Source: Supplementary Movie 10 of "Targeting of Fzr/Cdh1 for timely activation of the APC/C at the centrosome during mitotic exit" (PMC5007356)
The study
The authors work on Fzr (Cdh1), an activator of the ubiquitin ligase APC/C, and on the centrosome protein Spd2 in Drosophila. They film neuroblasts (neural stem cells) from third-instar larval brains, dissected and slightly squashed.

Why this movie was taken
The neuroblast lacks its own Spd2 (spd2-null mutant) and carries a transgene for normal Spd2 tagged with RFP (RFP-Spd2-WT). It is the comparison for neuroblasts carrying an altered Spd2. Green is AurA-GFP, the mitotic kinase Aurora A; red is mCherry-Tubulin, used to follow mitotic progression. Both are driven by the neuroblast driver wor-Gal4. RFP-Spd2 may also contribute to the red signal; overlap of red and green looks yellow. One panel, spinning disk confocal, single optical sections 30 s apart. The printed clock (min:s) runs from -14:30 to 18:00; zero is probably anaphase onset, the reference used in the paper, but the caption does not say so. Scale bar 5 µm.

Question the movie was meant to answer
How do the amount and location of AurA-GFP behave as this neuroblast goes through division, and when does any change happen?

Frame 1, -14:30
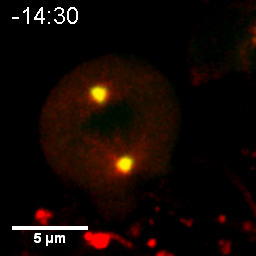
This larval brain neuroblast is preparing to divide, probably in late prophase. Its two centrosomes already sit on opposite sides of a central region from which tubulin is excluded, so the nuclear envelope is probably still largely intact. AurA-GFP, by contrast, is almost as abundant inside that region as around it, so the kinase probably passes between nucleus and cytoplasm.

Each centrosome is a centriole pair wrapped in pericentriolar material that nucleates microtubules. Spd2 helps build that material. In other work, Aurora A recruited there promotes centrosome maturation and spindle assembly, and APC/C with Fzr later, around mitotic exit, marks it for destruction. Because this cell's only Spd2 is the tagged wild-type protein, the movie shows how AurA behaves when normal Spd2 is supplied, and asks whether and when the kinase leaves the centrosomes or is lost from the whole cell.

Now AurA-GFP is strongly concentrated at both centrosomes, with only a faint pool elsewhere in the cell, so recruitment is well advanced. Tubulin overlaps it there, although RFP-Spd2 may add to that signal, and faint microtubules fan out from the lower centrosome toward the nucleus. No spindle has formed. The two centrosomes look similarly loaded, but their signal is clipped at its brightest, so small differences in AurA between them could be hidden. Nothing yet identifies which one the neuroblast will keep.

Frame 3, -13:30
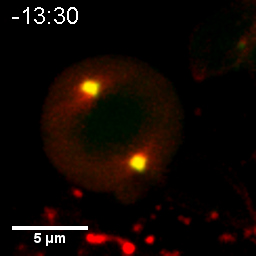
The neuroblast is still in prophase, with its nuclear envelope apparently still a barrier: the central region continues to exclude tubulin and has a more clearly defined edge. That region looks much larger than a minute ago, but a nucleus is unlikely to swell so fast. More likely the cell has shifted or turned, so the optical section now crosses a wider part of the nucleus.

The centrosomes have moved from about 5 to nearly 6 µm apart, and the line joining them has turned slightly. Microtubule motors, such as kinesin-5 or dynein at the nuclear surface or cortex, could be pushing or pulling them toward opposite poles, but turning of the cell could explain part of both changes. Microtubules from the upper centrosome now run alongside the nucleus rather than through it, consistent with asters growing around an intact envelope.

AurA-GFP stays concentrated at both centrosomes, with no visible release or loss from the cytoplasm.

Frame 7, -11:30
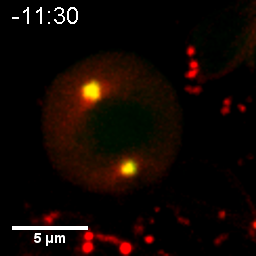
The neuroblast is still in prophase. Tubulin remains shut out of the nucleus and no spindle has formed, so the envelope is probably still a barrier. The centrosomes have stopped separating in this plane, staying about 6 µm apart, while the line between them has turned by several degrees. With the pair probably already on opposite sides of the nucleus, this fits a slow rotation of the cell, or of nucleus and centrosomes together, better than continued pushing apart.

The two centrosomes no longer look equally loaded. From -13:00 on, the lower one has a smaller AurA-GFP focus and a weaker tubulin aster, while the upper one keeps a large focus and strong microtubules along the nucleus. Neuroblasts can mature their two centrosomes unequally, but tilt of the lower one out of the single optical section would look the same. The cytoplasmic AurA pool shows no matching rise, and nothing suggests cell-wide destruction of the kinase.

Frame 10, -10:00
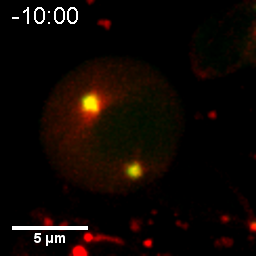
The nuclear barrier is probably starting to fail, moving the neuroblast from prophase into prometaphase. Until -10:30 the nucleus still clearly excluded tubulin. By -10:00 that exclusion has weakened and its border has blurred within a single 30 s step, as expected if pores disassemble and the envelope becomes leaky so that soluble tubulin diffuses in. In other Drosophila cells, the envelope first opens near the centrosomes and its remnants persist around the spindle. A shift of the optical section toward the nuclear edge could look similar, so lasting tubulin entry is needed to confirm this.

Microtubules from the upper centrosome still flank the nuclear region, and no spindle has formed. The centrosomes are slightly closer in this plane, about 5.3 µm apart, and their axis has turned further, consistent with continued rotation or tilt. AurA-GFP remains concentrated at both. The lower focus has dimmed further, but tubulin there has dimmed too, so tilt out of section remains more likely than selective loss of the kinase.

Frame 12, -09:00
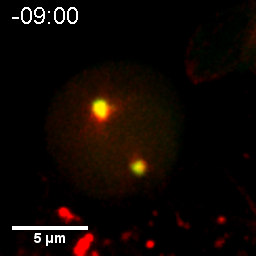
The nuclear barrier has now failed and the neuroblast is in prometaphase. Tubulin in the nuclear space, less than a fifth of the cytoplasmic level at -10:00, reaches about 80% of it by -09:30 and stays high at -09:00, the lasting entry expected once the envelope leaks. The surrounding cytoplasmic tubulin dims slightly at the same time, as if the soluble pool spreads into the nuclear volume.

AurA-GFP now forms a second pool. It rises in the former nuclear space from about the cytoplasmic level at -10:00 to roughly a quarter to a half above it at -09:00. In other cells, TPX2 freed from importins at envelope breakdown brings Aurora A to spindle microtubules (PMC6359016), which could explain this, though TPX2 is not imaged here; retention by envelope remnants is another possibility.

Short microtubule bundles extend from the upper centrosome into the former nuclear space, and the lower centrosome carries a tubulin cap on its inner side. These are probably early spindle fibres searching for chromosomes, which are unlabelled.

The centrosomes move steadily closer in this plane, from about 5.3 to 4.6 µm, with their axis unchanged. Inward forces after the nucleus opens could cause this, as could tilt. Both keep concentrated AurA, less at the lower one, so entry into prometaphase has not released it.

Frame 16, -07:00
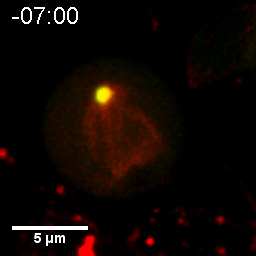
The neuroblast is now building its spindle. At -08:00 a microtubule bundle grows from the upper centrosome into the former nuclear space, and by -07:30 curved bundles reach toward the lower centrosome around a tubulin-poor interior where the unlabelled chromosomes probably lie. By -07:00 this array is broader. Some of its fibres may follow envelope remnants, which in other Drosophila cells surround the spindle.

The inward centrosome movement proved brief: spacing reaches about 4 µm at -08:30, then recovers to about 5 µm by -07:30, and the upper centrosome moves about 1 µm toward the cortex. Sliding by kinesin-5 within the new spindle could push the poles apart. The pole-to-pole axis also swings by more than 20 degrees between -08:00 and -07:00, so the spindle is turning as it forms.

AurA-GFP fills the spindle region to about 1.6 times its level in the surrounding cytoplasm from -08:30 to -07:30, so the kinase occupies the spindle as well as the poles. The lower AurA focus fades sharply from -08:00, leaving only a faint haze where fibres converge by -07:00, and its tubulin focus fades too, while AurA stays strong at the upper centrosome. The lower pole has therefore probably moved out of the optical section as the spindle tilted; selective loss of its AurA is less likely but not excluded.

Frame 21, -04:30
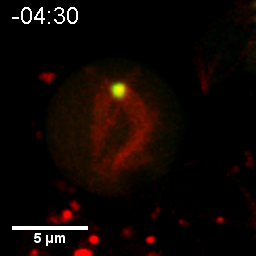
The neuroblast is consolidating its bipolar spindle and is probably in late prometaphase, with no sign of anaphase. From -06:00, the diffuse array resolves into distinct bundles that converge toward the lower pole, and by -04:30 thicker bundles enclose a smaller tubulin-poor space, probably occupied by chromosomes. Microtubule nucleation within the spindle, crosslinking and capture by kinetochores could all contribute. The upper centrosome shifts sideways by about 1 µm, so the whole spindle appears to be turning, as it may while aligning with cortical polarity.

A faint AurA-GFP haze marks the lower convergence point at -05:30 and -05:00. This supports a lower pole lying outside the optical section that still carries the kinase.

The upper AurA focus shrinks slightly but stays intense, without an obvious cytoplasmic rise. Its tubulin/RFP-Spd2 signal falls relative to AurA while spindle tubulin brightens, so bleaching alone is unlikely; altered pericentriolar material or a small focus shift is possible. Nothing yet suggests AurA destruction.

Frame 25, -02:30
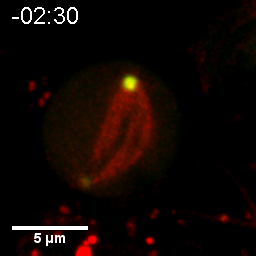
The neuroblast is drawing its spindle into a longer, more compact bipolar form and is probably nearing metaphase. The loose bundles thicken and close in, so the tubulin-poor interior shrinks to a narrow slit, and there is still no sign of anaphase. In this plane the poles move from about 6 µm apart at -04:00 to about 7 µm at -02:30, so the spindle now spans most of the cell. Outward sliding by kinesin-5 and cortical dynein pulling could lengthen it, but a spindle tilting back into the section would also look longer.

That tilt is supported by the lower pole, where faint AurA-GFP reappears at -04:00, weakens at -03:00, then forms a distinct focus at -02:30, exactly where the bundles converge. This weakens the case for selective AurA loss there. Its dimness may still be partly focus, so unequal loading cannot be judged. The upper centrosome keeps its intense AurA, and the cytoplasmic pool is unchanged.

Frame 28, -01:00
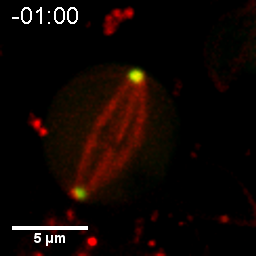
The neuroblast now has a well-ordered bipolar spindle and is probably in metaphase, with no anaphase yet. The bowed bundles straighten between the poles. A central bundle from the upper pole and another from the lower stop short near mid-spindle, as kinetochore fibres would if they end on aligned, unlabelled chromosomes.

Pole spacing in this plane grows steadily, from about 7 to 8.6 µm, along a nearly constant axis, bringing both centrosomes close to the cortex. The spindle has therefore stopped turning in this plane. Returning tilt probably explains much of the apparent growth, because the lower centrosome brightens as spacing grows; sliding or cortical pulling could add real elongation.

At that lower pole AurA-GFP recovers to a strong, compact focus, and tubulin/RFP-Spd2 signal returns beside it. The changing offset between them may come from movement between channel exposures. Its earlier fading was therefore very likely loss of focus; release followed by reloading is less likely. Both centrosomes hold AurA just before presumed anaphase, and a weaker pool still marks the spindle, about a quarter above the surrounding cytoplasm, so no large-scale loss has begun.

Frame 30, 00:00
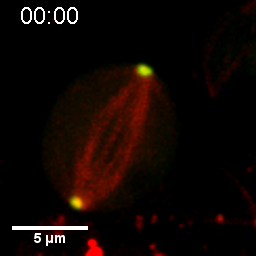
The neuroblast is probably at the metaphase–anaphase transition. Its spindle poles continue apart, from about 8.6 to 9.4 µm by -00:30 and 9.8 µm at 00:00, until both centrosomes lie against opposite sides of the cell. Cortical dynein pulling on astral microtubules and sliding within the spindle could drive this. Both poles are now well in focus, so tilt is a weaker explanation than before.

The central bundles that ended near mid-spindle give way to narrow tubulin-poor lanes along the spindle axis, with a faint fibre between them, while tubulin becomes more diffuse near the lower pole. Spindle reorganisation at anaphase onset could do this, but so could a small focus shift. Without labelled chromosomes, sister separation cannot be confirmed, and no furrow is visible.

AurA-GFP remains concentrated at both centrosomes, with no obvious cytoplasmic change. The kinase therefore persists to the probable start of anaphase; any large-scale loss must come later.

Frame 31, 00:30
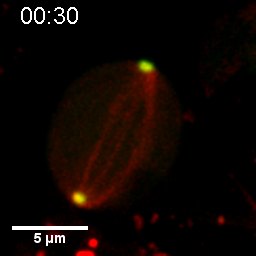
The neuroblast is probably in very early anaphase, with its spindle being remodelled rather than lengthened. The poles stay about 9.7–9.8 µm apart, and both centrosomes remain against the cortex, so the earlier separation has paused, at least in this plane.

Between them, the microtubule bundles become thinner and dimmer, and the tubulin-poor lanes widen and extend farther toward both poles. Kinetochore fibres shortening as they draw sister chromatids poleward, leaving interpolar microtubules behind, could produce this pattern. A slightly different optical section could also do so, and the unlabelled chromosomes cannot settle it. The diffuse tubulin near the lower pole has largely cleared within 30 s, so it was brief or partly a focus effect. No furrow is visible.

The two AurA pools now part ways. Along the spindle, AurA-GFP drops from about 20% above the surrounding cytoplasm at 00:00 to about 7% above it, so this pool is leaving as the microtubules thin. At both centrosomes it stays compact and intense. If anaphase began at zero, its onset frees AurA from the spindle but does not immediately strip the kinase from the poles, although near-saturated signal could hide a small loss there.

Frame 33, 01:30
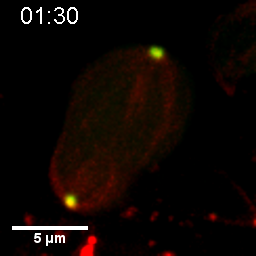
The neuroblast is now clearly in anaphase B: its poles move apart at an increasing rate, from about 9.7 µm at 00:30 to 10.2 µm at 01:00 and 11.3 µm at 01:30. The whole cell lengthens with them, so tilt alone is unlikely; midzone sliding and cortical pulling probably drive this. The timing supports zero as anaphase onset.

Cytokinesis is probably beginning. By 01:30 the flank facing away from the neighbouring cell flattens and bends slightly inward, and the opposite side tapers, nearer the lower pole. That position would give a smaller lower daughter, as expected for a ganglion mother cell, with the upper centrosome staying in the neuroblast.

The spindle bundles thin and fade, especially on the flattening side, while diffuse tubulin fans out from the lower pole. Microtubule turnover or a focus shift could explain this.

The spindle pool of AurA-GFP is gone by 01:00: the remaining bundles carry no more kinase than the cytoplasm beside them. The change may be release as much as destruction, since AurA leaves together with spindle microtubules. Both centrosomes stay intense, so the centrosomal kinase outlasts the spindle pool and persists into anaphase B. The slightly smaller foci are too subtle to call loss.

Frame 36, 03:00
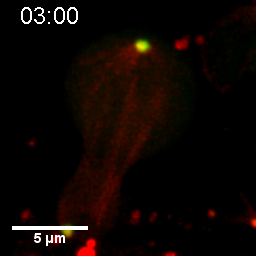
The neuroblast is in late anaphase B and dividing asymmetrically, with its furrow pinching in nearer the lower pole. One flank indents visibly by 02:00 and both by 02:30. By 03:00 a neck roughly 3 µm wide joins a broad upper cell to a much smaller lower one. This fits actomyosin ring contraction and strengthens the reading of the upper cell as the renewed neuroblast and the lower as the ganglion mother cell.

The poles keep separating, from about 11.3 to 13 µm, as the cell elongates. Microtubule bundles move inward with the closing neck and run through it by 03:00, probably forming a central spindle, while a tubulin fan strengthens beneath the upper centrosome, as expected if its aster regrows.

AurA-GFP stays intense at the upper centrosome, with no obvious cytoplasmic change. The lower focus dims from 02:30 and looks weaker at 03:00, but the scale bar covers part of it and tubulin/RFP-Spd2 fades too, so early AurA loss there cannot be separated from focus shift.

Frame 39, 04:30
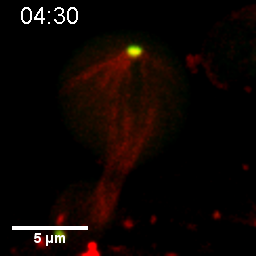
The neuroblast is moving from anaphase B into telophase: its poles have stopped separating, staying about 13 µm apart, while the furrow keeps closing. The neck narrows from roughly 3 to 1.5 µm, mainly as one flank moves inward, and the two unequal cells round up. The constricting ring probably gathers interpolar microtubules into the compact bundle now filling the neck, a central spindle that could support the final stages of cytokinesis.

In the neuroblast, microtubules grow from the centrosome along the cortex from 03:30 and become a prominent one-sided aster by 04:30. This growth fits falling Cdk1 activity. The tubulin-poor lane beneath the centrosome may mark chromosomes or a reforming nucleus.

AurA-GFP remains intense at the neuroblast centrosome, although its focus flattens, perhaps because the centriole pair is reorienting. The ganglion mother cell's focus stays weaker than at 02:00 but does not clearly dim further: the part not hidden by the scale bar keeps a similar peak from 03:00 to 04:30. Its tubulin/RFP-Spd2 signal fades, so focus drift remains possible. The faint cytoplasmic pool is not clearly changed, so there is still no cell-wide loss.

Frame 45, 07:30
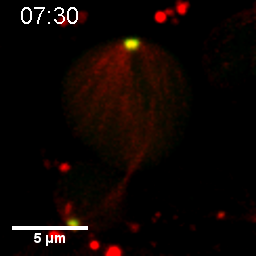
The dividing neuroblast is in telophase and nearly finished with furrowing. The furrow closes mainly from one flank, taking the neck from about 1.5 µm to 0.4 µm and squeezing the central spindle into a thin bridge that also dims. The ring has probably compacted the remaining midzone microtubules into a midbody-like bridge while others disassemble, but abscission is not visible. In the neuroblast, the one-sided aster spreads into a broad, interphase-like array around the tubulin-poor area, which may be the reforming nucleus.

AurA-GFP still marks both centrosomes seven and a half minutes after zero. The neuroblast's stays intense, is strongest near 06:00, and forms a bar along the cortex about 1.4 times longer than wide. Two centrioles lying side by side could give this shape, but the clipped signal does not resolve two lobes. The ganglion mother cell's centrosome moves about 1.2 µm inward and clears the scale bar by 05:30. In the open, its AurA focus is still clearly weaker than at 02:00, so concealment does not explain that drop; modest AurA loss or focus drift could. It is also weaker than the neuroblast's. The cytoplasmic pool shows no clear change, so large-scale destruction has not started visibly.

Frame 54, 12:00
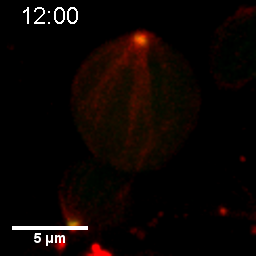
The neuroblast is now losing AurA from its centrosome, the first sustained fall there in this division. AurA-GFP slips below its telophase level at about 08:30, is roughly 20% below its 06:00 level by 09:00, drops fastest between 09:00 and 11:00, reaches half by about 10:30 and is under a third by 12:00. Saturation may have hidden an earlier start. Tubulin/RFP-Spd2 holds steady at the same centrosome and microtubules stay anchored there, so drift or collapse of its material cannot readily explain this. Bleaching is unlikely too, because the cytoplasmic AurA signal stays level meanwhile.

Destruction, probably through APC/C–Fzr, would fit the timing, but release is equally open: by a rough estimate the whole centrosomal pool, spread through so large a cell, would raise the cytoplasm by only a few percent. The ganglion mother cell's centrosome also seems to weaken after 07:30, though the scale bar covers part of it.

The daughters are entering interphase. The microtubule bridge thins, with its middle faint or broken by 10:30, yet fibres on both sides of the contact still line up at 11:00–12:00; abscission is unproven. In the neuroblast, the broad array resolves into bundles running from the centrosome around tubulin-poor areas, at least one probably the reformed nucleus.

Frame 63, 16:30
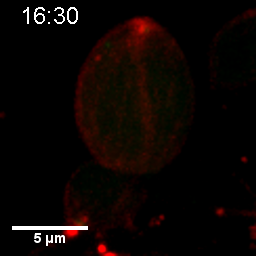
The neuroblast centrosome has now lost nearly all visible AurA while remaining an active microtubule organiser. From under a third of its 06:00 level at 12:00, AurA-GFP falls to about an eighth by 13:30 and to a trace by 16:00, a slowing tail after the faster earlier drop. Tubulin/RFP-Spd2 persists there and microtubules still run from it, so AurA is removed without dismantling that centre.

The fading focus also splits. It becomes two spots about 0.4 µm apart by 14:30–15:30, and by 16:00–16:30 one small AurA speck lies 1.6, then nearly 3 µm from the apical spot, carrying little tubulin/RFP-Spd2 and no aster. In larval neuroblasts the daughter centriole stays as the apical microtubule centre while the mother centriole sheds activity and moves away in early interphase (PMC7433902), so this is probably that separation.

The ganglion mother cell's AurA fades too, more slowly, with a weak remnant just above the scale bar. Loss from both daughters fits APC/C–Fzr destruction in early interphase, but release into the cytoplasm is not excluded.

The neuroblast stretches from about 9.2 to nearly 10 µm along its centrosome axis, probably through changed cortical tension. Its side bundles fade, leaving one main bundle beside probable nuclear space, still in line with fibres in the ganglion mother cell around 12:30–15:30.

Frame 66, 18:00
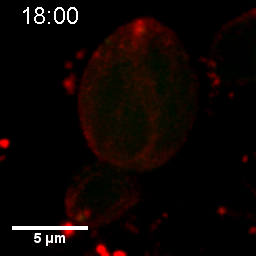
The loss of AurA now looks stable, and both daughters are settled in early interphase. The neuroblast's apical centrosome regains no AurA-GFP beyond a trace, yet it keeps its tubulin/RFP-Spd2 focus against the cortex. A second AurA speck still roams near the cortex, 3.7 µm from the apical one at 17:00 and about 2.4 µm at 18:00, with only weak tubulin/RFP-Spd2 and no aster, as expected for an inactive centrosome that has separated. The ganglion mother cell still has a weak AurA remnant beside a tubulin/RFP-Spd2 spot, so its clearance is incomplete.

The neuroblast's main microtubule bundle stays straight until 17:00, then fades and by 18:00 curves around a rounded tubulin-poor area, probably the nucleus. Tubulin also outlines a dark oval in the ganglion mother cell, consistent with a reformed nucleus. Microtubule turnover or slight rotation could explain both changes. The neuroblast has stopped stretching.

With wild-type Spd2, AurA therefore stays at the centrosomes through mitosis, although its spindle pool goes at anaphase onset. At the neuroblast centrosome it falls from about 8–9 minutes after zero, to half by 10:30 and about an eighth by 13:30. This late timing fits APC/C–Fzr destruction, but the movie alone cannot show that Fzr or Spd2 causes it, or that the kinase is destroyed rather than released.

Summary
Spd2 helps build the pericentriolar material that nucleates microtubules, and Aurora A concentrates there during mitosis. In this neuroblast, whose only Spd2 is the tagged wild-type protein, both centrosomes already carry intense AurA-GFP at -14:30, while the nucleus still excludes tubulin but not AurA. Tubulin fills the nuclear space by -09:30, marking prometaphase, and AurA gathers there too. A bipolar spindle forms from about -08:00, turns by roughly 60 degrees in this plane until about -02:30, and is well ordered by -01:00. After probable anaphase onset at zero, the poles move from about 9.7 to 13 µm apart between 00:30 and 03:00. A displaced furrow, visible from about 02:00, yields a large renewed neuroblast and a small ganglion mother cell, with the neck down to about 0.4 µm by 07:30.

AurA leaves in two steps. The spindle pool goes between 00:00 and 01:00. The neuroblast centrosome loses its AurA from about 08:30 and keeps only a trace by 16:00, while microtubules still run from it; its centrioles probably separate from about 14:30. In other work APC/C–Fzr marks AurA for destruction around mitotic exit, which fits the second step but is not tested here.

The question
AurA-GFP is concentrated at both centrosomes from prophase to telophase (-14:30, 00:00, 04:30, 07:30), with a faint pool throughout the cell. A spindle pool reaches about 1.6 times the surrounding cytoplasm at -08:30 to -07:30, eases to about 1.25 times before anaphase and is gone by 01:00. The neuroblast centrosome's signal shrinks by about 40% between -06:00 and 01:30 and partly recovers by 06:00, probably through focus, bleaching and changing pericentriolar material. Its final fall starts around 08:30, is fastest between 09:00 and 11:00, reaches half by 10:30 and about an eighth by 13:30. The ganglion mother cell's focus is weaker from about 03:00, fades later and keeps a remnant at 18:00.

The movie answers location and timing clearly for the neuroblast centrosome, but amount only partly. Clipped signal could hide an earlier start, focus drift probably caused the lower centrosome's fading near -07:00, and the scale bar later obscures it. Bleaching does not explain the final fall, because the cytoplasm stays level, but destruction and release are not separated: the centrosomal pool is too small to raise the cytoplasm noticeably. One control cell cannot show what Spd2 or Fzr contributes.

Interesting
1. AurA leaves the spindle within about a minute of zero, some eight minutes before its final fall at the neuroblast centrosome begins. The two pools may be held by different partners, such as TPX2 and Spd2. Confidence is moderate to high for the sequence, low for the partners. Test: film AurA-GFP with labelled TPX2 and chromosomes, with and without Fzr.

2. The neuroblast centrosome keeps its tubulin/RFP-Spd2 focus and microtubules after losing AurA (12:00–18:00). Interphase organising activity may need little AurA. I am confident of the sequence, less of independence, since unseen AurA could remain. Test: inhibit AurA acutely after telophase and follow γ-tubulin and EB1 comets.

3. The fading AurA focus splits in two at 14:30–15:30, and one speck then wanders 2–4 µm away without an aster. This is probably the inactive mother centriole leaving the active daughter, so both keep a little AurA. Confidence is moderate, since the specks are faint and hop between frames. Test: z-stacks with Asl and Centrobin markers.

